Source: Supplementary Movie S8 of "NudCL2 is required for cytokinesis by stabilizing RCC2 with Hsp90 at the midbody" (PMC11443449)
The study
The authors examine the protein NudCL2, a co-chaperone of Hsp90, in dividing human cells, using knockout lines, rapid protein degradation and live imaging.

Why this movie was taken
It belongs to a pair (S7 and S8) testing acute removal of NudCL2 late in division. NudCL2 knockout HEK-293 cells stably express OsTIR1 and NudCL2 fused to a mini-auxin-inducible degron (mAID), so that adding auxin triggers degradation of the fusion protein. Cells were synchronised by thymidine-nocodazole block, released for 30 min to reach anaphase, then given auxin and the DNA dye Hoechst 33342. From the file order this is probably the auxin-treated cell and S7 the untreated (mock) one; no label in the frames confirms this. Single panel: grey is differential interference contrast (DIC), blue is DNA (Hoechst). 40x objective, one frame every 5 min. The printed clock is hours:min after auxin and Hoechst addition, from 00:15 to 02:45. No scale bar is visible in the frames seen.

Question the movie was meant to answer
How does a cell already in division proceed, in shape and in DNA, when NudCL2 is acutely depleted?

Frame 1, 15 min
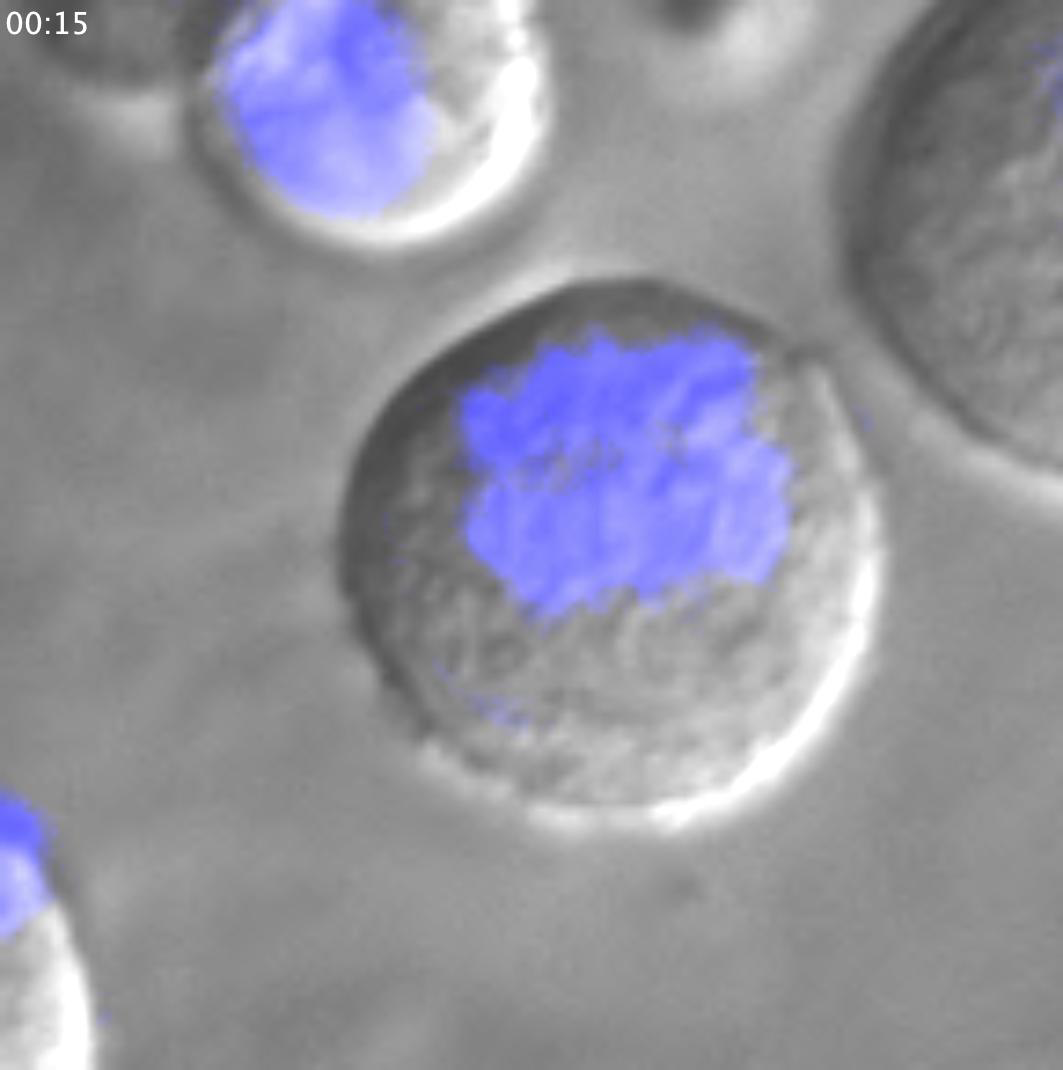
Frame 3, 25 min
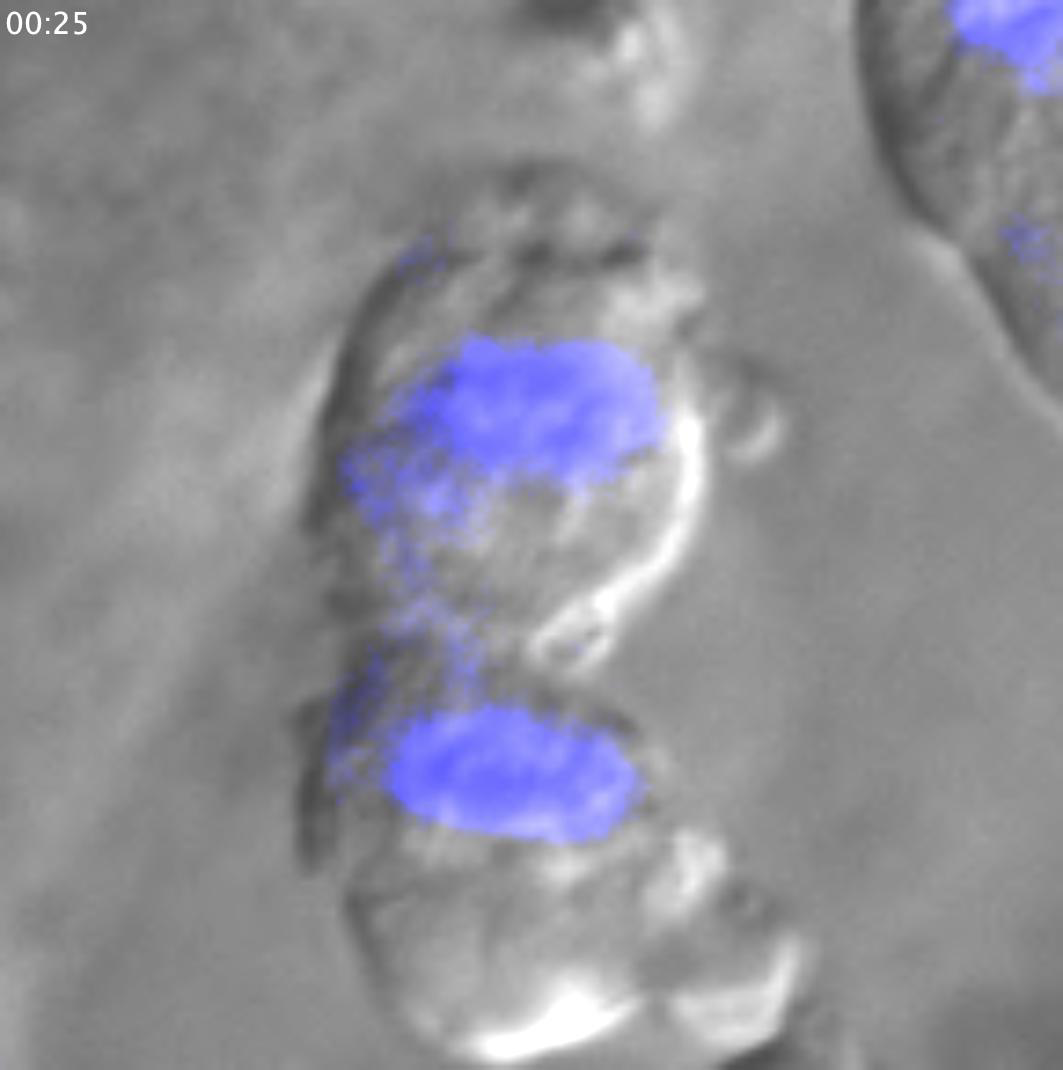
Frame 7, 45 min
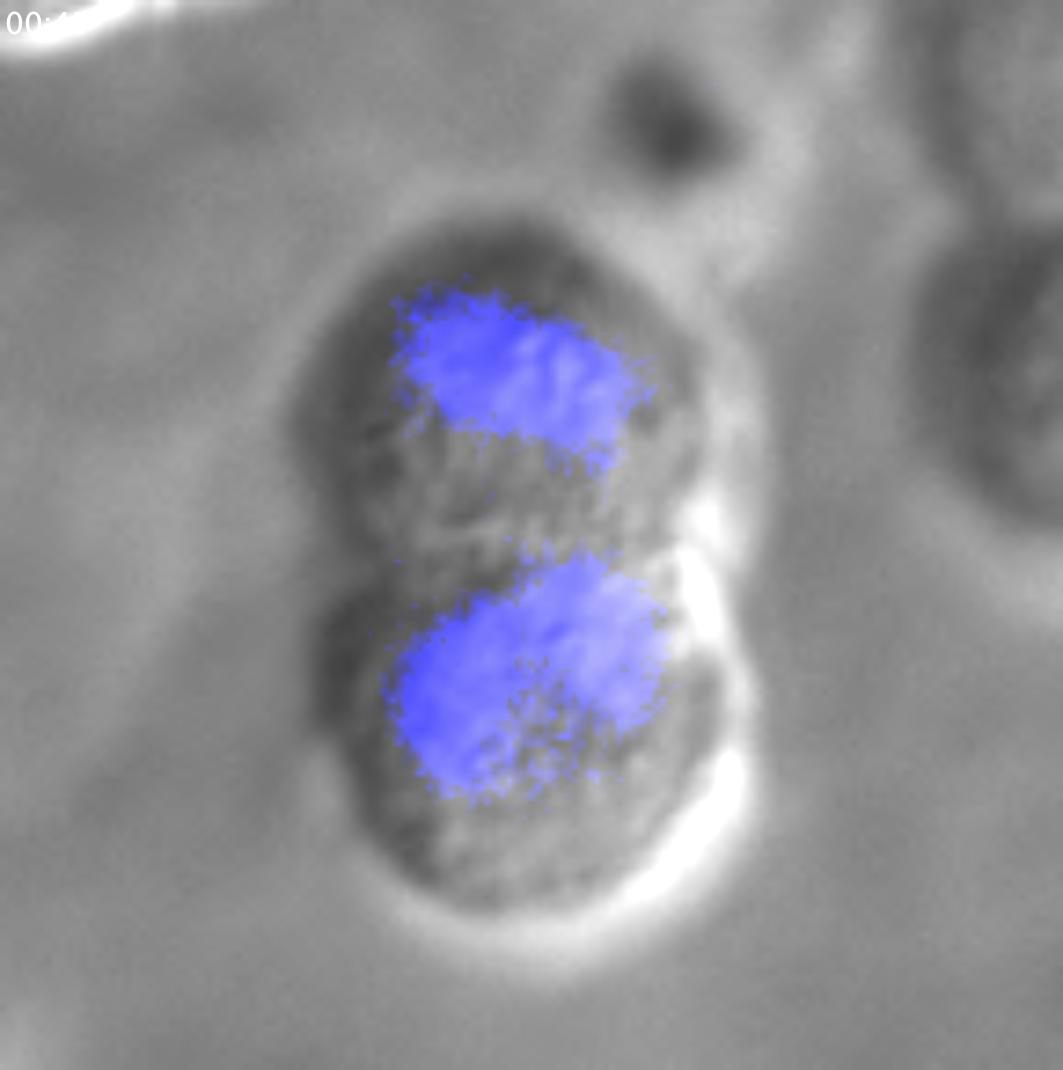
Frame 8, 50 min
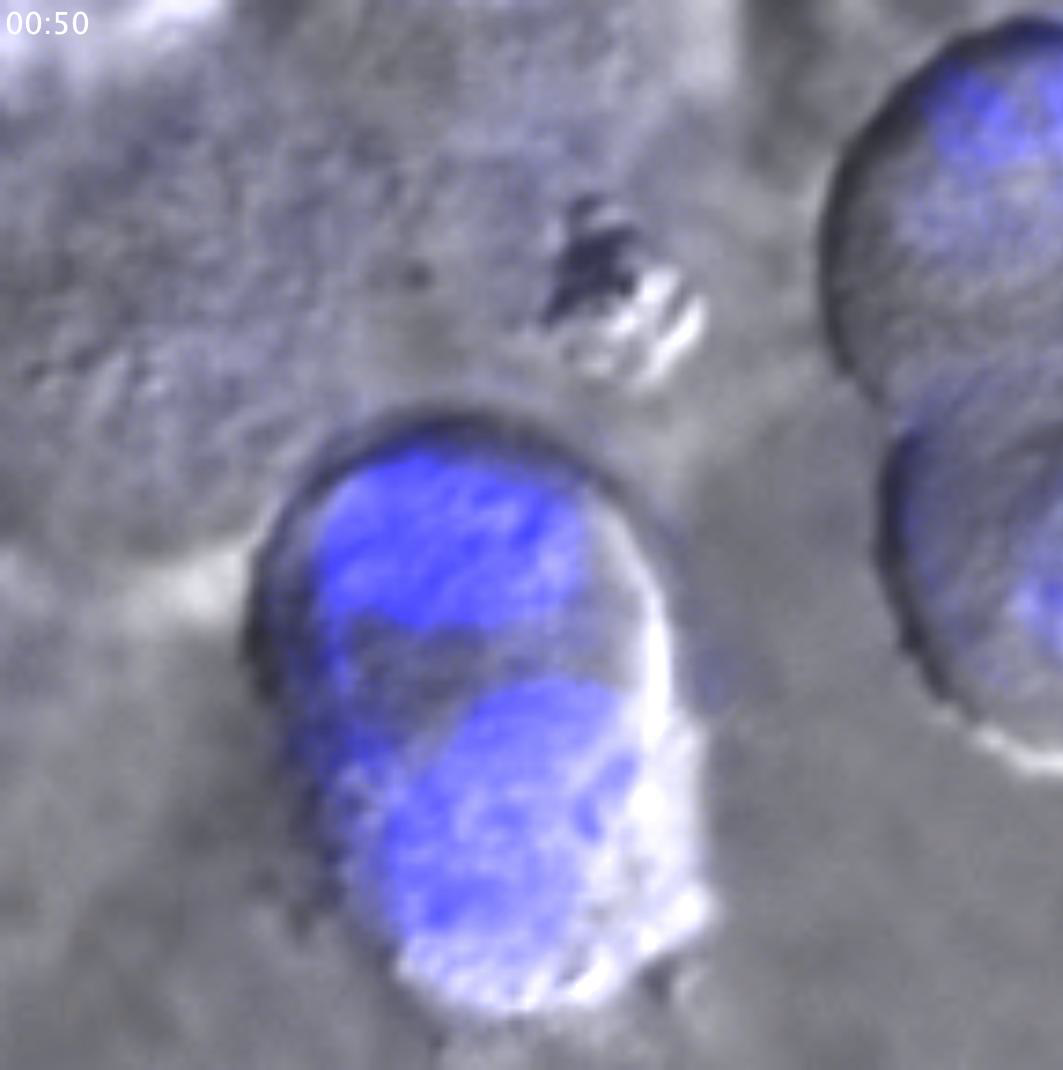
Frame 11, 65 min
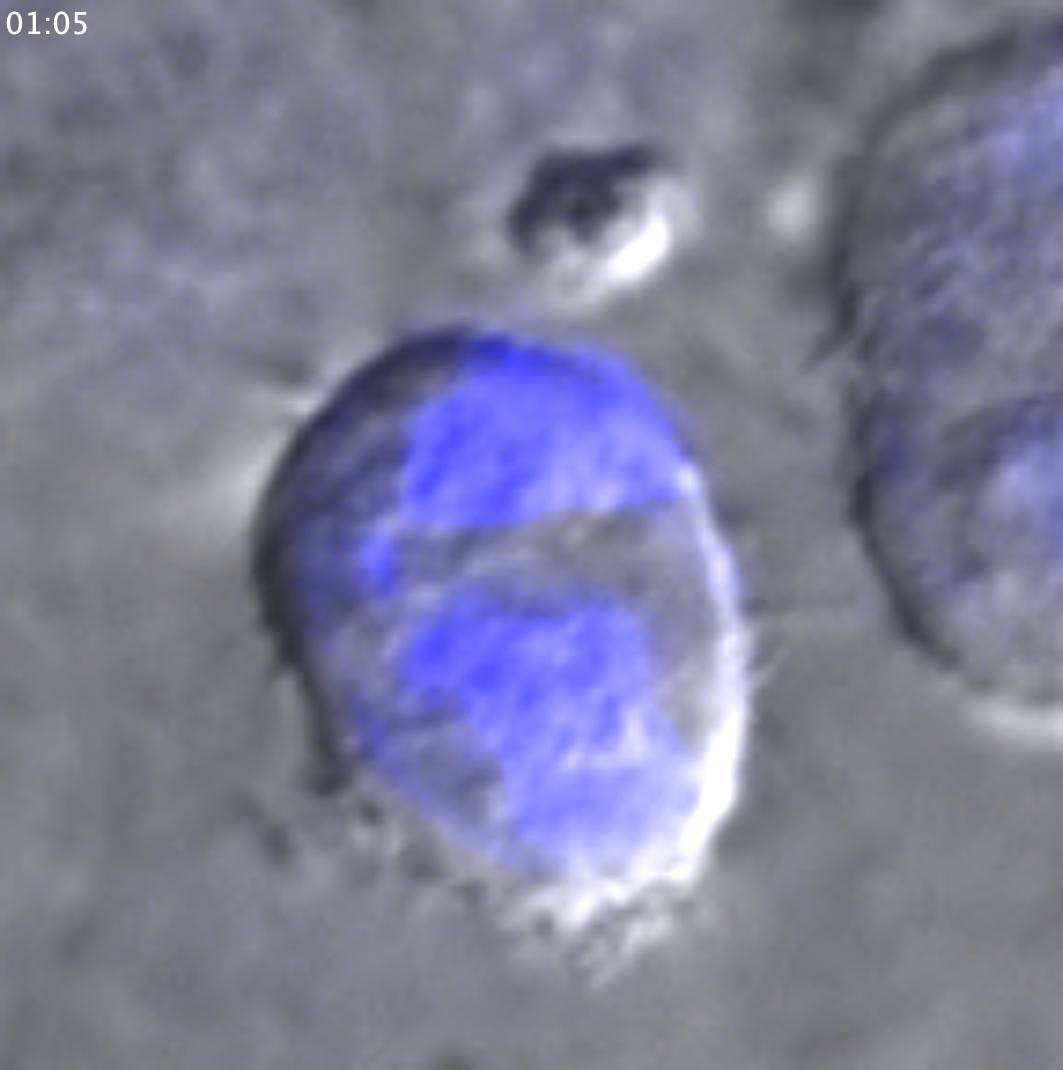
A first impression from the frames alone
A deep furrow stays broad, then appears to open before any midbody bridge is visible. The frames show a deep furrow at 25 min, a neck still broad at 30-35 min, shallower notches at 40-45 min and a nearly smooth oval from 50 min. Furrow loss from chromatin bridges or abscission defects usually follows formation of a narrow intercellular bridge, which is not seen here. If real, this early opening points to a ring that cannot finish closing or hold its position (myosin II, anillin, RhoA or central spindle anchorage). It fits abscission failure less well. Focus jumps between 45 and 50 min, so the last step is the weakest part. The shallowing at 40-45 min precedes that jump.

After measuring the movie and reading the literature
Broad neck does not prove early furrow opening
In one dividing human cell the waist looks wide and later disappears, but the one untreated control cell measured had an equally wide waist at first and still divided, and a boundary can be traced across the waist, so the movie does not show that the furrow opened before a bridge formed.

What cannot be tested comes first: no membrane or midbody marker and no z-stack exists, so the movie cannot show whether the halves shared cytoplasm or whether a midbody lay at another depth.

A dividing cell normally pinches to a thin bridge around a midbody. The first reader proposed that this cell never gets there: its neck stays broad and opens, moving the defect from the midbody to the contractile ring.

The shape change is real. In this one auxin-treated cell the neck, relative to the lobes, goes 0.55, 0.68, 0.64, 0.78, 0.92 between 25 and 45 min, and an oval follows.

Breadth itself is not diagnostic. The single mock cell measured, which separates, stands at 0.62-0.77 over 30-50 min, with no thin bridge resolved. A knockout cell shows a clear bridge (0.32-0.35) and ten minutes later a contact of 0.62-0.67 as its daughters press together. So the neck at 30-35 min is ordinary. The values at 40-45 min are not matched by the mock.

Nor does the neck look plainly open. A dark edge can be traced across it in 4 of 4 frames at 30-45 min, in every jittered placement, and in 0 of 3 frames of cells still open in early anaphase; the mock daughters pass in 5 of 5. Against this, the matching bright edge passed in only 1 of 4 frames in one run and 2 of 4 in another, margins at 40-45 min are small, and a crease on an open saddle-shaped neck could mimic the edge. The test has no power after 50 min.

Focus is part of the story. Fine texture collapses at 45 min, the frame said to precede the focus jump. But blurring the mock did not widen its neck, and blurring this cell's 35 min frame reached only 0.79. Defocus may explain 40 min; it does not explain 0.92. Rotation, overlap or true opening must add to it.

The best account, at about 60%, is appressed, overlapping daughters with a hidden bridge and later failure. True early reopening keeps about 20%. Hoechst strands between the masses at 25-35 min are a further possible contributor, not measured in the mock.

The paper shows this cell in Fig. 1O and reports furrow regression, with failure in about 56% of auxin-treated cells. It shows disordered midbodies in fixed knockout cells and never measures the neck. RCC2, its proposed target, is still strong at 30 min of auxin. Ingression followed by regression is known for MKlp1 and MKlp2 loss. The shape change is seen, its regression is already reported, and opening before a midbody is unsupported.

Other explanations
1. True early reopening of an incompletely closed furrow, about 20%. For: 0.64 to 0.92 over 35-45 min, blur accounts for only part; no bridge seen. Against: edge across neck, ordinary breadth at 30-35 min. The ring/myosin/anillin/central-spindle cause is wholly untested.
2. Chromatin in the division plane, about 12%. For: Hoechst strands between the masses at 25-35 min, remnants at 40; not evident in mock frames. Against: one cell, hard display threshold, depth unknown, not measured in the mock.
3. Focus or rotation alone with daughters never fused, about 8%. For: texture loss at 45 min, image jump at 45-50; a line between halves by eye around 85-110 min and a separately outlined lower cell at 125-150 min. Against: blur does not widen the mock neck; authors score the cell as failed.

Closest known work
PMC11443449 (source, opened): same cell, regression reported; differs by placing the defect at the midbody.
PMC3672163 (nearest in kind, opened): all HeLa cells depleted of MKlp1 or MKlp2 ingress then regress, MKlp1 earlier; same class of event, other proteins.
PMC12886786 (opened): anillin and septins scattered at the bridge after PIPKIgamma loss; states septins prevent regression.
PMC4830538 (opened): NudC loss gives elongated bridges and reduced abscission; related protein, different shape.
Left as new: nothing established; only an untested possibility that NudCL2 acts before the midbody.

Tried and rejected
Closed versus open sphere sizes: fit error too large. Edge tracing after 50 min: no power. Defocus as the full cause of widening: rejected by the blur test. Necks in S5 and S13 and zero or >1 values: outlines not inspected or segmentation failed, not used. Unrotated neck values from 50 min: merged with surroundings.

